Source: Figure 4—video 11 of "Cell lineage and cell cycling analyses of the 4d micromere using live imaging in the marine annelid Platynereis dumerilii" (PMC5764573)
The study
The authors film living embryos of a marine worm by confocal microscopy and trace by hand the descendants of one early cell, 4d, whose two daughters are ML (left) and MR (right).

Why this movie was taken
It is one of a set showing the same traced embryo (Sample A), each highlighting one sub-lineage of ML. The D quadrant was injected at the four-cell stage with mRNA for HistoneH2A-mCherry (nuclei), mVenus-Cdt1(aa1-147) (cell cycle reporter) and EGFP-caax (membranes); fluorescence is shown in grey and the uninjected part is dark. Spots placed on nuclei in Imaris: blue, ML lineage; yellow, cells of the 7ml sub-lineage (7ml is a daughter from the seventh division in the ML line); orange, some MR-lineage cells (only partly traced); pink, putative primordial germ cells. Lateral view, probably dorsal up and posterior right, as in the paper's other lateral view. One stack every 10 min for about 12 h from about 8 h after fertilization, warmer than the standard 18°C; the clock shows elapsed time. Scale bar 20 µm.

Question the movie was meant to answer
Where do the descendants of 7ml go, and how are they arranged relative to the rest of the ML lineage?

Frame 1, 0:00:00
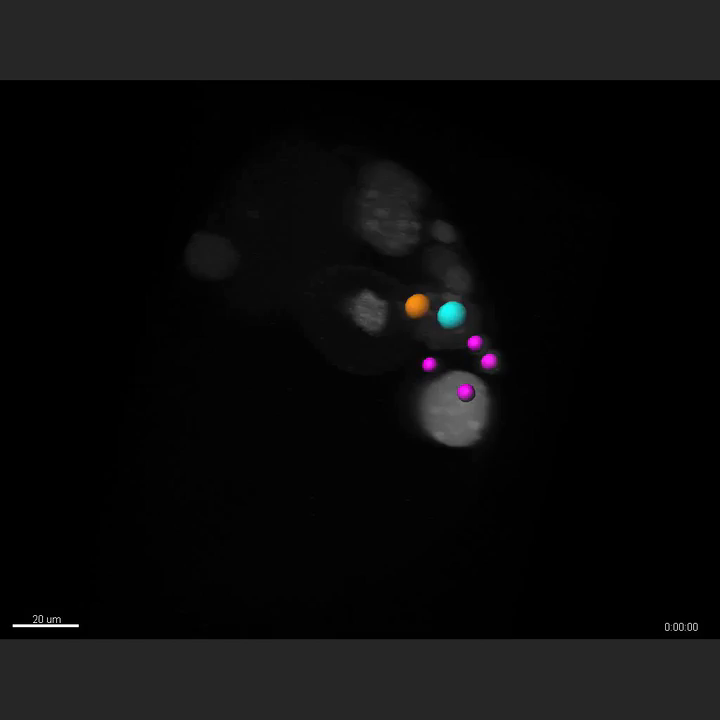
The founders of the trunk mesoderm are at work at the rear of this spiralian embryo. Known lineage work shows that 4d divides into left and right daughters, ML and MR, each of which first buds off two very small cells, the putative primordial germ cells. ML and MR then behave like stem cells (teloblasts), dividing unequally again and again to lay down left and right mesodermal bands, so birth order may help set where each daughter's progeny end up. This movie tests that for one daughter, 7ml.

The lineage is now just past the germ-cell step: one ML nucleus and one tracked MR nucleus sit about 10 µm apart, with four putative germ cells clustered beside them, on the probable ventral and posterior side. Four is the number expected if both sides have completed their two early divisions. No 7ml cell is marked, consistent with ML not yet having reached its seventh division. One germ cell overlaps a large, bright labelled body, probably another D-quadrant derivative at a different depth. The large pale cell with a mottled nucleus, anterior to MR, may be the yolky 4D macromere. The merged grey signal cannot separate histone from Cdt1, so cell-cycle phase is unreadable here.

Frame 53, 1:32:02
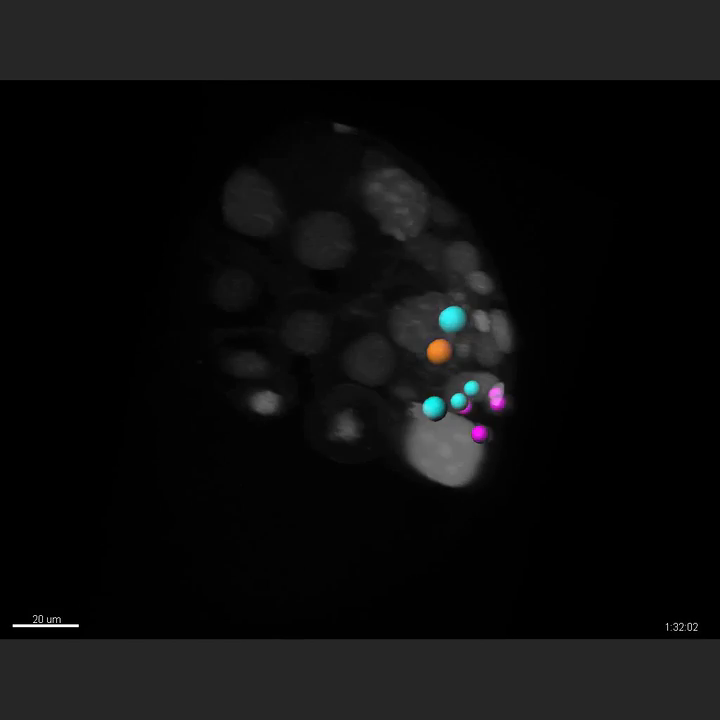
ML is now working as a teloblast, adding three marked daughters in about 75 minutes while keeping its own place beside MR. One new daughter appears by 0:12, a second by 0:45 and a third by 1:14, so it divides roughly every half hour. If the two germ-cell divisions count as ML's first and second, these are its third to fifth, and 7ml is still to come, which fits the absence of any 7ml spot.

The daughters lie between ML and the germ cells. The third has a larger spot and sits about 25 µm from ML, so later daughters may be bigger, though spot size is only a rough guide. The four germ cells have not multiplied. MR shows no marked daughters, but its tracing is partial.

Neighbouring D-quadrant cells divide too: condensed chromosomes recur in the large pale cell's region, which weakens my 4D suggestion for that cell. The big bright body, undivided throughout, could instead be 4D's nucleus.

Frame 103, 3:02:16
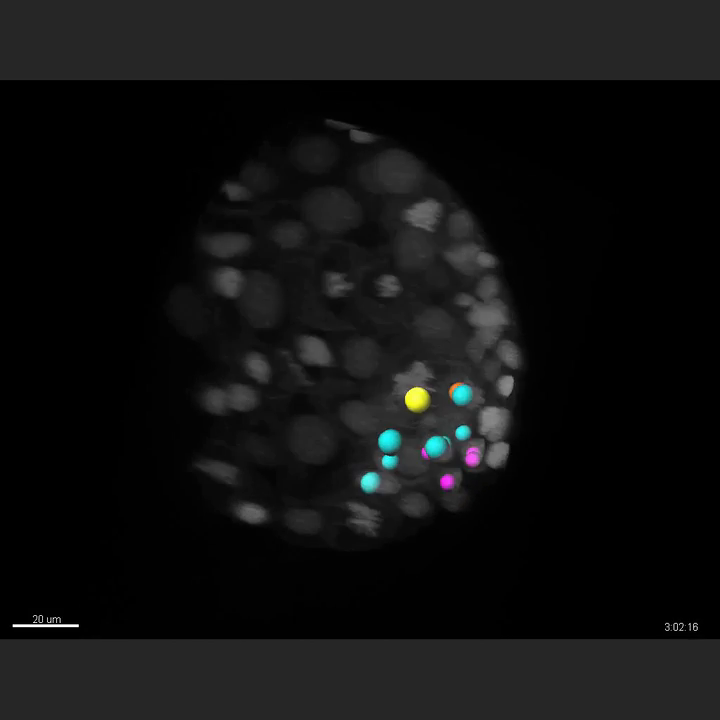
ML has now produced 7ml, after another daughter that appears by 2:00. Marked by 2:29, 7ml is the fifth daughter after the germ-cell step, so counting those two divisions as first and second holds up. 7ml lies about 13 µm anterior to ML, dorsal to its older siblings, and is still single at 3:02. ML's spot is now smaller than 7ml's, so this division may have left more volume in the daughter, though spot size remains a weak guide.

The older daughters have begun dividing, probably starting to build the mesodermal band. The four earlier non-ML spots become six by 3:02, the additions coming from the larger, later-born cells, which extend anteriorly and ventrally. The two small first daughters stay undivided beside the four unchanged germ cells.

A second MR-lineage spot at 2:47 suggests MR is dividing in parallel.

One correction: the big bright body broke up by 2:00, probably entering mitosis, so it was not a persistently undivided nucleus.

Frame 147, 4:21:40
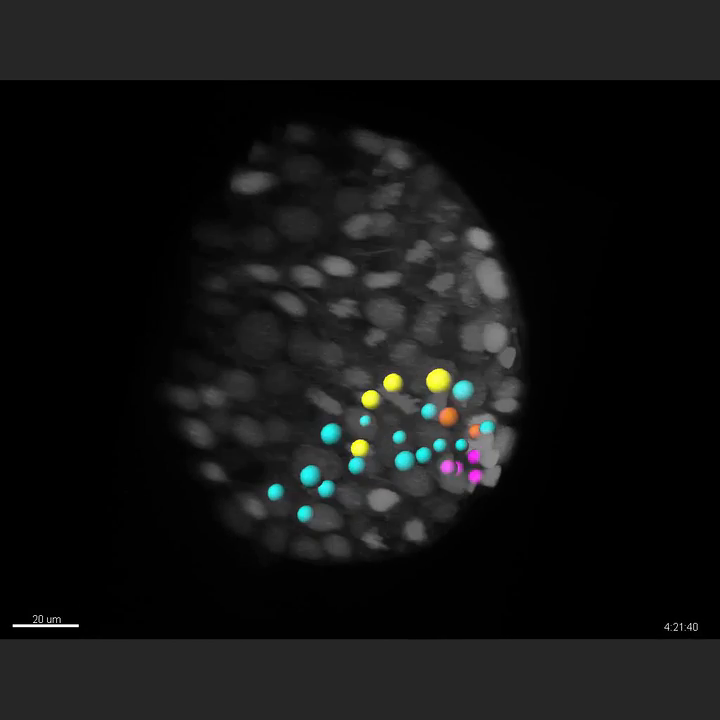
7ml has now founded a small clone in which the branch nearer the head probably divides faster. It splits by 3:13 into an anterior cell and one that stays dorsal, beside the teloblast region. The anterior cell divides by 3:52, and one of its products probably divides by 4:21, giving four cells. The posterior sister seems undivided for over an hour, so cycle length may differ between daughters.

The clone lines the dorsal edge of the forming band, but one cell now lies ventrally among older ML progeny, so lineage blocks are not cleanly separated. The other ML cells roughly double, from 7 to 15, mostly after 3:40, and the projected band lengthens from about 38 to 64 µm. Even the two small, earliest of these daughters take part: after more than three and a half hours undivided, each becomes two cells between 4:14 and 4:21. Division adds cells, while migration or carriage by neighbouring tissue probably spreads them forward.

ML itself divides by 3:13. Companion tracings of this embryo identify the larger product, next to 7ml, as the next daughter, 8ml, and the smaller, more posterior one as 8ML. 8ml divides by about 4:00, while 8ML stays single. The four germ cells stay undivided at the rear, consistent with cell-cycle quiescence.

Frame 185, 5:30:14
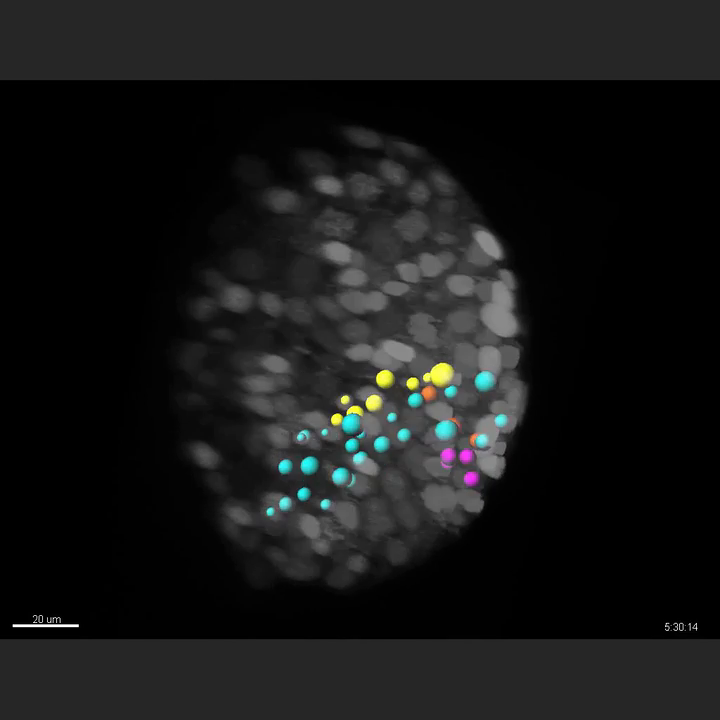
The 7ml clone doubles from four to eight cells, mostly in a late burst. One anterior cell gains a sister by 5:04; the other three probably all divide between 5:19 and 5:30, suggesting loose synchrony. The large posterior sister stays single for about two hours until then, supporting a longer cycle in that branch. The tiny spot now beside it hints at unequal division.

Mixing with older progeny now looks more limited: the ventral 7ml cell shifts dorsally as the surrounding ML cells rearrange, and the clone forms a nearly continuous oblique row along the band's dorsal edge.

Other ML cells rise from 15 to about 24, yet the projected band lengthens only modestly (about 64 to 70 µm along the body axis). Division is therefore mainly thickening it rather than extending it.

Posteriorly, a large cell divides by 4:43 into two similar-sized cells. Companion tracings of this embryo place it in the 8ml clone, so this is a daughter clone growing, not another teloblast step; 8ML itself stays single. A third MR spot follows by 4:54. The four germ cells remain undivided beside the growing mesoderm.

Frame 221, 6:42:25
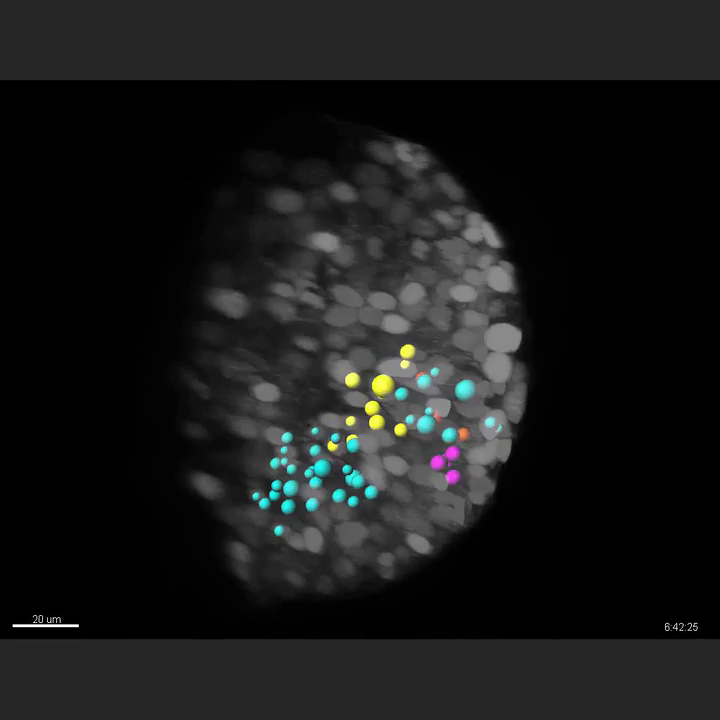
The mesodermal band is resolving into blocks, with the 7ml clone wedged between older ML progeny at the front and ML cells still at the rear. The older progeny draw together into an anterior-ventral cluster, mostly after 6:09, so the once continuous ML chain now has a gap that 7ml cells span.

The clone grows only from eight to about ten or eleven cells, mostly after 6:20, but it changes shape: its rear closes forward and a cell appears on its ventral-posterior flank, turning the shallow row into a steep strip. Since division was slow, rearrangement or carriage by neighbouring tissue probably did most of this. "Dorsal edge" is now too simple a description. Mixing still looks limited to the clone's ventral tip, where projected depths are ambiguous.

Other ML cells rise from about 24 to 36 with little change in overall band length, so packing increases. Companion tracings of this embryo show that the posterior gain comes mainly from the 8ml clone (about five to nine visible cells), while 8ML has given only two cells by 6:42. The rear is therefore filling by clone growth rather than by continued teloblast budding. Neither MR spots nor germ cells visibly multiply.

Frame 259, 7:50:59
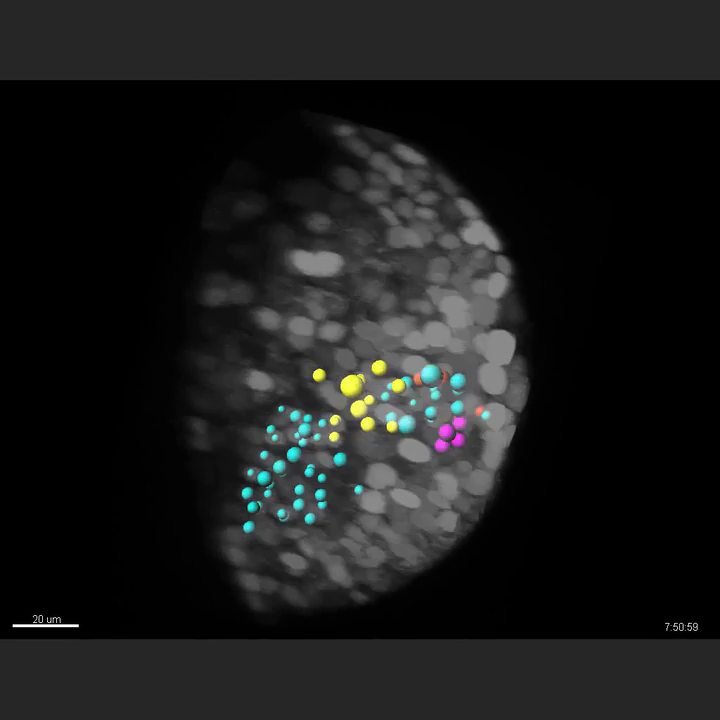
The mesoderm is now mainly sorting by position, with proliferation slower. The older ML progeny separate from the rest as an anterior-ventral block that shortens along the body axis (about 35 to 28 µm) while reaching further dorsally, mostly after 7:14. One cell lags behind it. Division alone would not narrow a block, so cells probably rearrange, though slight embryo rotation could contribute.

The 7ml clone gains only one or two cells, to about 11 or 12, and its steep strip compacts into a broader group. Its ventral tip now borders the older block, which further weakens my mixing claim. Its rear meets younger ML cells, so the clone bridges two ML populations. In leeches, individual mesodermal blast cells found segment-scale clones; 7ml may do something comparable.

Other ML cells rise from about 36 to 45, including at the rear. One MR cell appears to divide by 6:53. The germ cells still number four, but they shift about 8 µm dorsally, toward the posterior ML cells.

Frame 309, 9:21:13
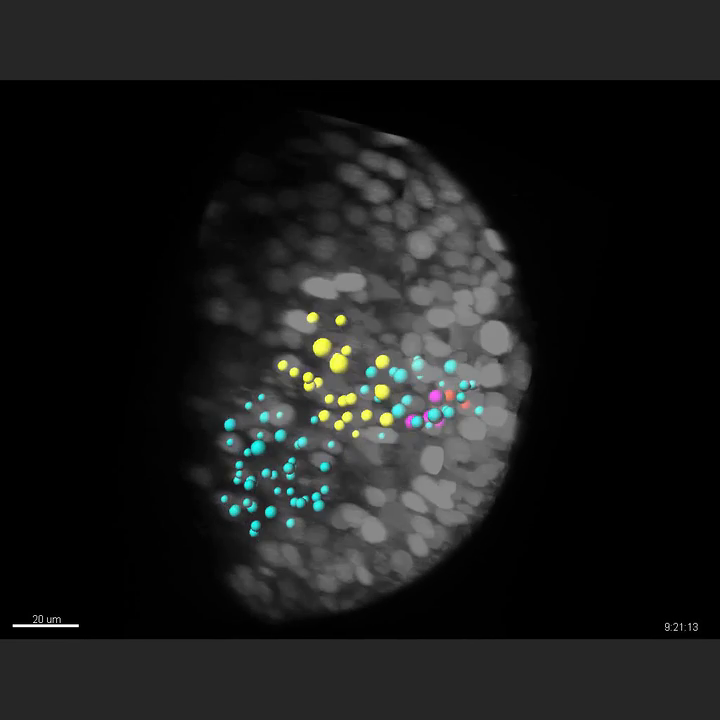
The 7ml clone shifts from mainly rearranging to growing and spreading. It rises from about 11 to 21 cells, added in steps through the interval, so roughly one division per cell on average, though the steps suggest the cells are not tightly synchronous. Its largest cell, conspicuous through 8:45, then appears to divide, leaving two large spots side by side by 9:14. The clone's dorsoventral extent grows from about 21 to 35 µm, mostly after 8:34, as an anterior arm reaches dorsally while the ventral part stays beside the younger ML cells. Division supplies cells, but the directed extension probably also needs migration or oriented rearrangement.

The older ML block gains fewer cells (about 33 to 40) and its leading edge advances about 5 µm. The 7ml clone stays between it and the posterior ML cells with little mixing at its borders, supporting a birth-ordered, possibly segment-related arrangement.

The four germ cells still do not divide and remain within about 10 µm of one another, but together they move about 9 µm anteriorly and dorsally into the posterior ML territory. In companion tracings the centres of the 8ml and 8ML clones shift only about 2 to 3 µm, so simple carriage by those neighbours looks less likely than active movement, although other tissue could be carrying them.

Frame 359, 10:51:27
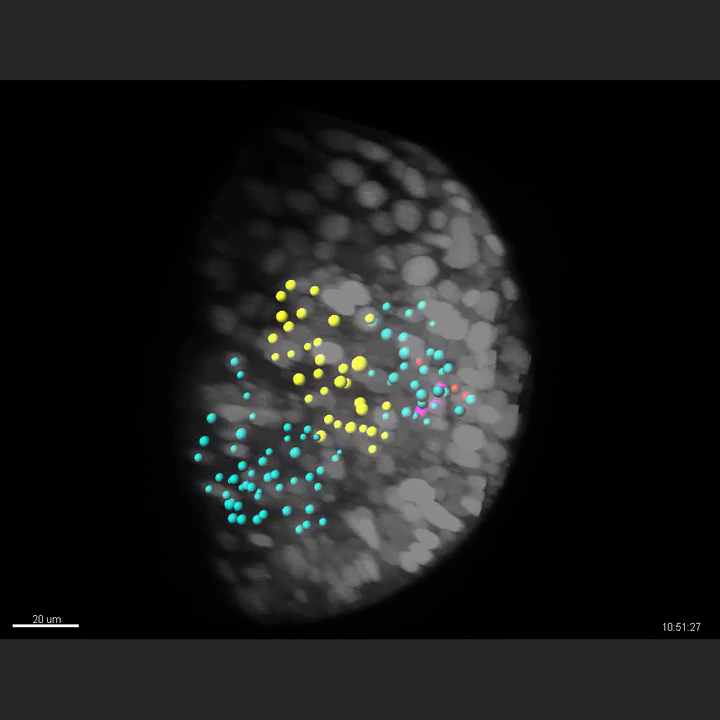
The left mesoderm is now separating into three side-by-side territories that all lengthen toward the dorsal side: older ML progeny in front, the 7ml clone in the middle, younger ML cells at the rear. Companion tracings of this embryo show that birth-order neighbours sit next to each other: the 6ml clone forms the part of the older block that reaches furthest dorsally, in front of 7ml, and the 8ml clone makes up most of the rear territory. The 7ml clone grows from 21 to about 33 cells and spans about 49 µm dorsoventrally, up from 35, mostly after 10:18. It advances both dorsally and ventrally, so oriented divisions or cell rearrangement probably add to the increase in number. One large 7ml cell seems to stay undivided, consistent with unequal cycle lengths within the clone.

The younger ML cells extend about 17 µm dorsally throughout the interval, while the 6ml clone sends out a dorsal file of cells late on. Because neighbouring clones extend in parallel, shared tissue movement could contribute. Borders remain mostly clean, which strengthens the segment-like interpretation, though no segment boundary is visible.

The germ cells show no sign of division, though some spots overlap. At 9:54 they lie in a row about 11 µm long among the posterior ML cells, and they drift roughly 4 µm further dorsally by 10:51.

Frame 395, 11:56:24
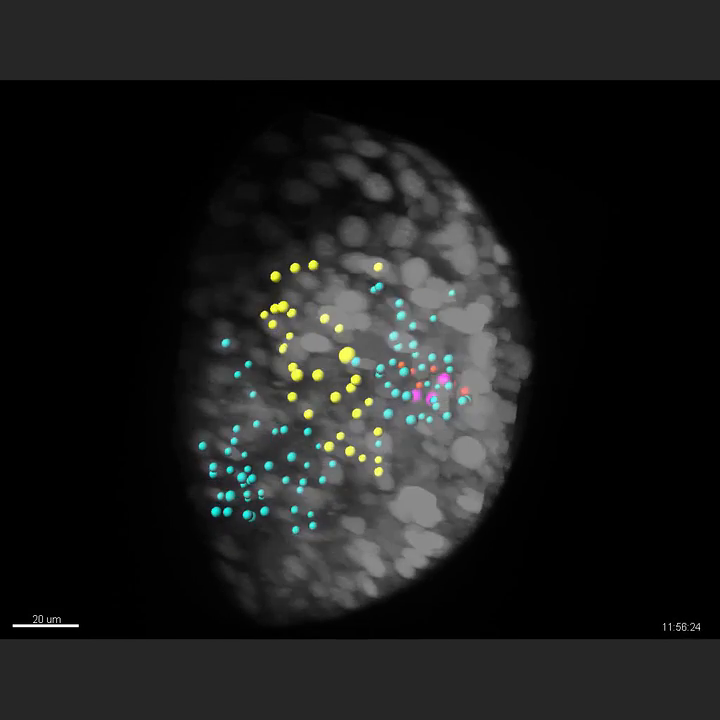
The 7ml clone is now elongating with little or no proliferation. It holds at roughly 31 to 33 cells while its dorsoventral span grows from about 49 to 62 µm, both ends advancing 6 to 7 µm. Division cannot explain this stretch, so migration, rearrangement or tissue stretching probably drives it. The clone does not narrow in projection and its cells thin out, although narrowing in depth could be hidden. Its anterior-dorsal cells form a curved file, while one posterior cell climbs steadily about 15 µm beside the younger ML cells. The large 7ml cell stays single.

The two large neighbouring clones show no clear growth, but their dorsal tips also advance about 6 µm, so shared movement remains likely. 7ml still forms the middle territory, though one or two younger ML cells, from the 8ml clone in companion tracings, lie among its posterior cells, so that border is not perfectly sharp. At the extreme rear, 8ML's visible descendants rise only from three to about five.

About five marked MR cells are visible by 11:34, up from three, but others may simply have been hidden behind nearer spots, so this does not establish division. The germ cells show no division, though one spot is probably hidden by overlap.

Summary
ML, the left mesodermal founder, works as a teloblast for the first three hours, and birth order largely predicts where its daughters' clones lie. At 0:00 ML and MR sit beside four putative germ cells. ML adds three daughters by 1:14, a fourth by 2:00 and 7ml by 2:29, roughly one every half hour, then splits by 3:13 into 8ml and a smaller posterior cell, 8ML. After that, growth comes mainly from the daughters' clones: 8ml expands at the rear, while 8ML stays single for about three hours and yields only about five cells by the end. 7ml divides unevenly, reaching four cells by 4:21, eight by 5:30, only about 11 by 7:51, then 21 by 9:21 and about 33 by 10:51. Meanwhile its older siblings' progeny spread forward and, from about 6:10, gather into an anterior-ventral block. From 8:34 the 7ml clone extends dorsoventrally, from about 35 µm at 9:21 to 62 µm at 11:56. The last hour of stretching occurs with little division, so rearrangement, migration or shared tissue movement probably drives it. The germ cells show no division, and end further dorsally, among the posterior ML cells.

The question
The movie answers this clearly for overall arrangement, partly for mechanism and fate. 7ml's descendants occupy the middle of the left mesoderm, behind older ML progeny and in front of younger ones. 7ml starts dorsal to its older siblings (3:02), its clone bridges the anterior and posterior ML populations (6:42), remains between them as it expands (9:21), and ends as a tall, loose dorsoventral territory (11:56). Companion tracings of the same embryo place the 6ml clone directly in front of it and the 8ml clone directly behind, so the order in space follows the order of birth. Borders are mostly clean, but one or two 8ml cells lie among its posterior cells, and depth overlap could create or hide mixing. In leeches, single mesodermal blast cells found repeating elements of the segmental mesoderm (PMC3724503), and this layout is compatible with that, but no segment boundary or differentiation marker shows what the clone becomes, and this is one embryo.

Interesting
1. The 7ml clone alternates slow and fast growth. Its largest cell persists through 8:45, then appears to divide by about 9:14, and one large cell remains single to the end. This could reflect programmed, branch-specific cycle lengths. I am fairly confident of the uneven growth, less so of its cause. Separating the Cdt1 signal from histone and tracing several embryos would show which phase lengthens.

2. The clone stretches about 13 µm after 10:51 without clear growth, while neighbouring clones also extend dorsally. It could be actively rearranging or being carried. The stretch is clear in projection; the cause is a guess. Three-dimensional tracks measured against the ectoderm, plus acute actomyosin inhibition, could test this.

3. The germ cells move about 23 µm dorsally between 6:42 and 11:56 without visible division, entering posterior ML territory. The centres of the neighbouring 8ml and 8ML clones move only about 10 to 12 µm the same way, so the germ cells change neighbours rather than simply riding with them; active migration is my guess, but push or pull from other tissue is possible. Independent labelling in this species also finds that these four cells do not replicate their DNA again during larval life (PMC3348064). Three-dimensional tracks, a search for protrusions, and ablation of adjacent ML cells could distinguish these.

